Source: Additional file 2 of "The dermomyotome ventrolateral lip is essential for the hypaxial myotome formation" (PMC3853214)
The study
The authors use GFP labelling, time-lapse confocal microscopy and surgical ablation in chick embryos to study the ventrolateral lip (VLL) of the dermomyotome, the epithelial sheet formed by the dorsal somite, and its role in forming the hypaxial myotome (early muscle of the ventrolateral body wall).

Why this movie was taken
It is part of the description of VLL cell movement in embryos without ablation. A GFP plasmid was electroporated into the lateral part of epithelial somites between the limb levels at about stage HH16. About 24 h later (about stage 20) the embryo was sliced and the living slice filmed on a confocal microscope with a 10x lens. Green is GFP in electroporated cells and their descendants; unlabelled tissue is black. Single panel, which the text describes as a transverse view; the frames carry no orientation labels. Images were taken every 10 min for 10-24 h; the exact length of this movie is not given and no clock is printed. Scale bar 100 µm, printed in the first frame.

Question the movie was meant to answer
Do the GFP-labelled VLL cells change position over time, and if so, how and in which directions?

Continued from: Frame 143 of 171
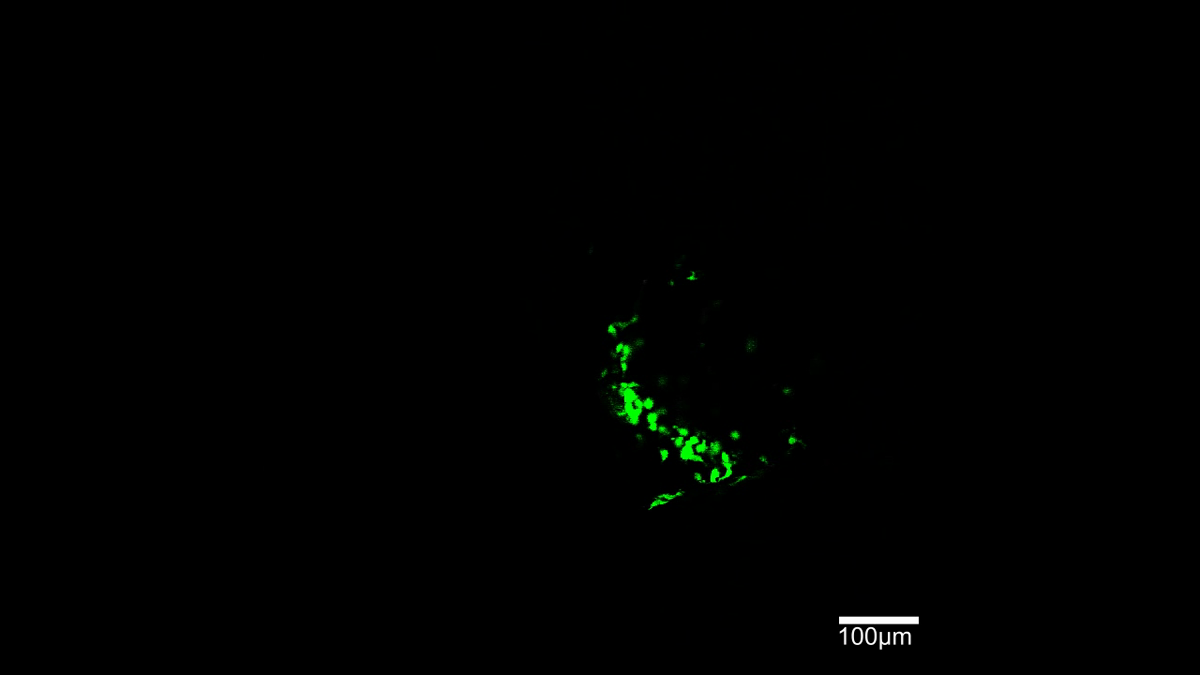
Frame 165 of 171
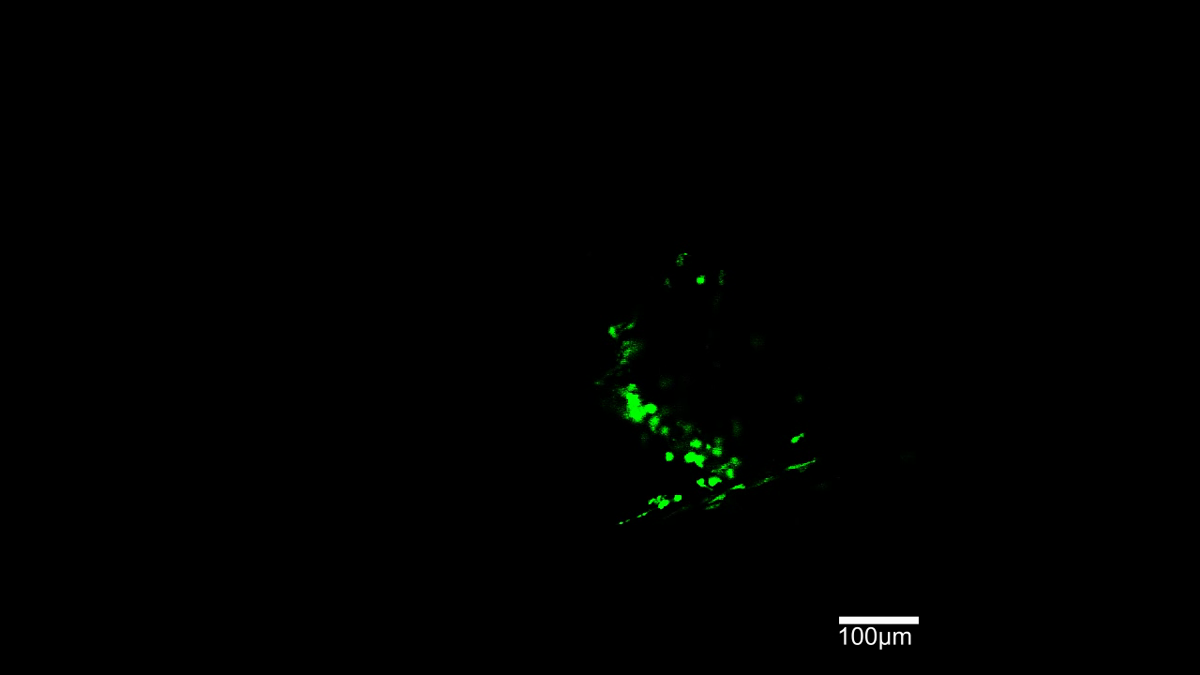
The forward lip cells loosen, but they advance no more than the body wall that holds them. The middle clump opens into separate bodies, and the tip ends about 5-10 µm farther ventrally, while the neighbouring tissue moves about 15 µm the same way and the packed core about 5 µm. The curved tip strand shortens into a compact cell, so the spreading I described at frame 143 does not last. Fading of neighbouring cells shows that focus is still drifting.

Flattened profiles now line up end to end for about 250 µm, well beyond the lip. In brightfield they lie in the loose, layered ventral surface of the body wall, which favours a labelled sheet of the coelomic lining. Muscle is less likely, since myotome fibres normally run along the body axis and would look short in a transverse slice. One profile lies steadily farther from the trunk, by about 30 µm from frame 153, which exceeds the local tissue motion; it glides, or a sloping sheet enters focus.

The spindle-shaped surface profile breaks up at one end into smaller bodies, so it was probably several cells or is now retracting or fragmenting. The isolated cell ahead reshapes and turns, but barely travels.

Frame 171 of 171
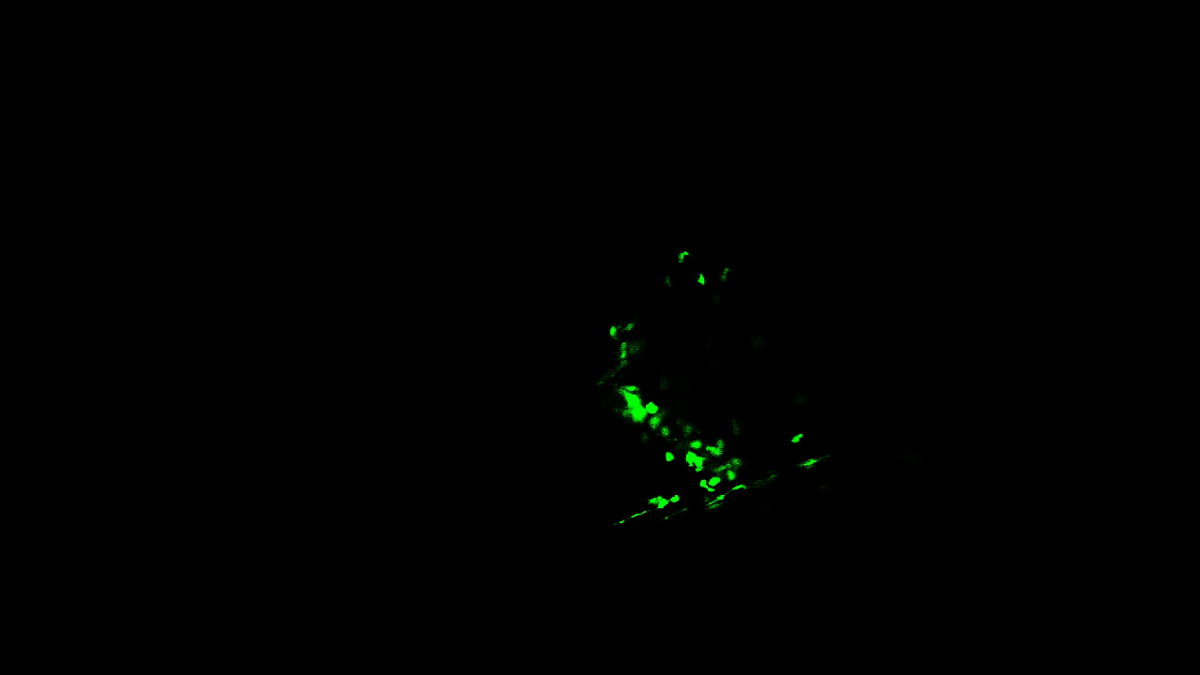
The labelled lip population ends without further advance: the packed core, middle cells and tip all hold position in the one new image of this interval. The compact bodies at the surface press together again, and the beaded profile beside them becomes a nearly continuous strand, which weakens the fragmentation I raised at frame 165. Behind the core, one diffuse cell narrows and a rounded cell becomes angular, through shape change or slight refocusing.

The flattened profile near the isolated cell shifts about 10 µm along the surface by frame 168, while the isolated cell stays put, so it either glides or is a sloping sheet entering focus. The image is then held, so the stillness that follows is not evidence that motion stopped.

Overall, forward lip cells moved ventrolaterally, mostly early, and much of that was carriage by the bending body wall with a modest advance of their own. No labelled cell was seen entering the myotome, and muscle differentiation remains untested.

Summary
From other work, the ventrolateral lip supplies the hypaxial myotome (PMC3935115), and lip and myotome invade the body wall together between the limbs (PMC13399026). A brightfield recording of the same slice gives the orientation: the packed core lies beside the somite, and the looser, angular cells point ventrolaterally along the ventral side of the body wall. During frames 1-51 the loose end moves ventrolaterally while the core lags, and the core-to-tip distance grows by roughly 30 µm. The body wall itself bends ventrally by about 40-50 µm in this period, so most of the ventral shift is carriage; a mainly lateral advance of perhaps 15-30 µm remains for migration, intercalation or growth. From frames 51-116 the advance stalls; cells change shape near the ventral surface, and the focus shifts at frames 85 and 94. A larger refocus at frame 119, probably after a gap of over an hour, reveals other cells, so positions cannot be compared across it. During frames 119-171 the tip loosens but moves no more than its tissue. Each image is held for about three frames, so the movie holds only about 56 images: about 9 h at 10 min per image, plus the gap, which agrees with the stated range.

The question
Yes, in part. The labelled cells change position, and the direction is ventrolateral into the body wall. Frames 1-51 show it best, but the cells and the bending body wall move together, and only a modest advance is the cells' own. The clearest independent movement is in isolated cells: one moves about 45 µm laterally in frames 23-39 through tissue that is not moving laterally. The 10-15 µm advance in frames 119-143 is matched by the tissue. Inward movement to the myotome is not seen: the isolated cells lie laterally in body-wall mesenchyme, on the side away from the expected myotome, and those at frame 119 appeared on refocusing. Myotome entry cannot be judged without a muscle marker. Whether the bending is growth or relaxation of the cut slice is unknown.

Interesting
1. Isolated cells lie well ahead of the front. One crosses tissue at close to 1 µm per minute (frames 23-39); another changes direction and branches (frames 51-109), then barely travels. In other work, endothelial cells arise from the same hypaxial dermomyotome region as muscle progenitors (PMC10495111), so these may not be muscle progenitors. The independent movement is fairly clear, identity is not. Staining the filmed slice for VEGFR2 and Pax3 would test it.

2. Flattened labelled cells line the free ventral surface of the body wall, about 250 µm long in frames 165-171, and some profiles appear to glide along it. This is probably the coelomic face, so they may be lateral plate cells that took up plasmid, or somite-derived cells on a basement membrane. The position is clear; identity and gliding are not. Laminin, lateral plate marker and Pax3 staining with z-stack imaging would help.

3. Cells become compact near the front and at the surface. The flank cell in frames 109-116 rounds within about 20 min without a focus jump, whereas the oval seen from frame 94 coincides with one. This could mean lost adhesion, stress or coming division. A nuclear reporter, cadherin imaging and a live caspase sensor would separate these.

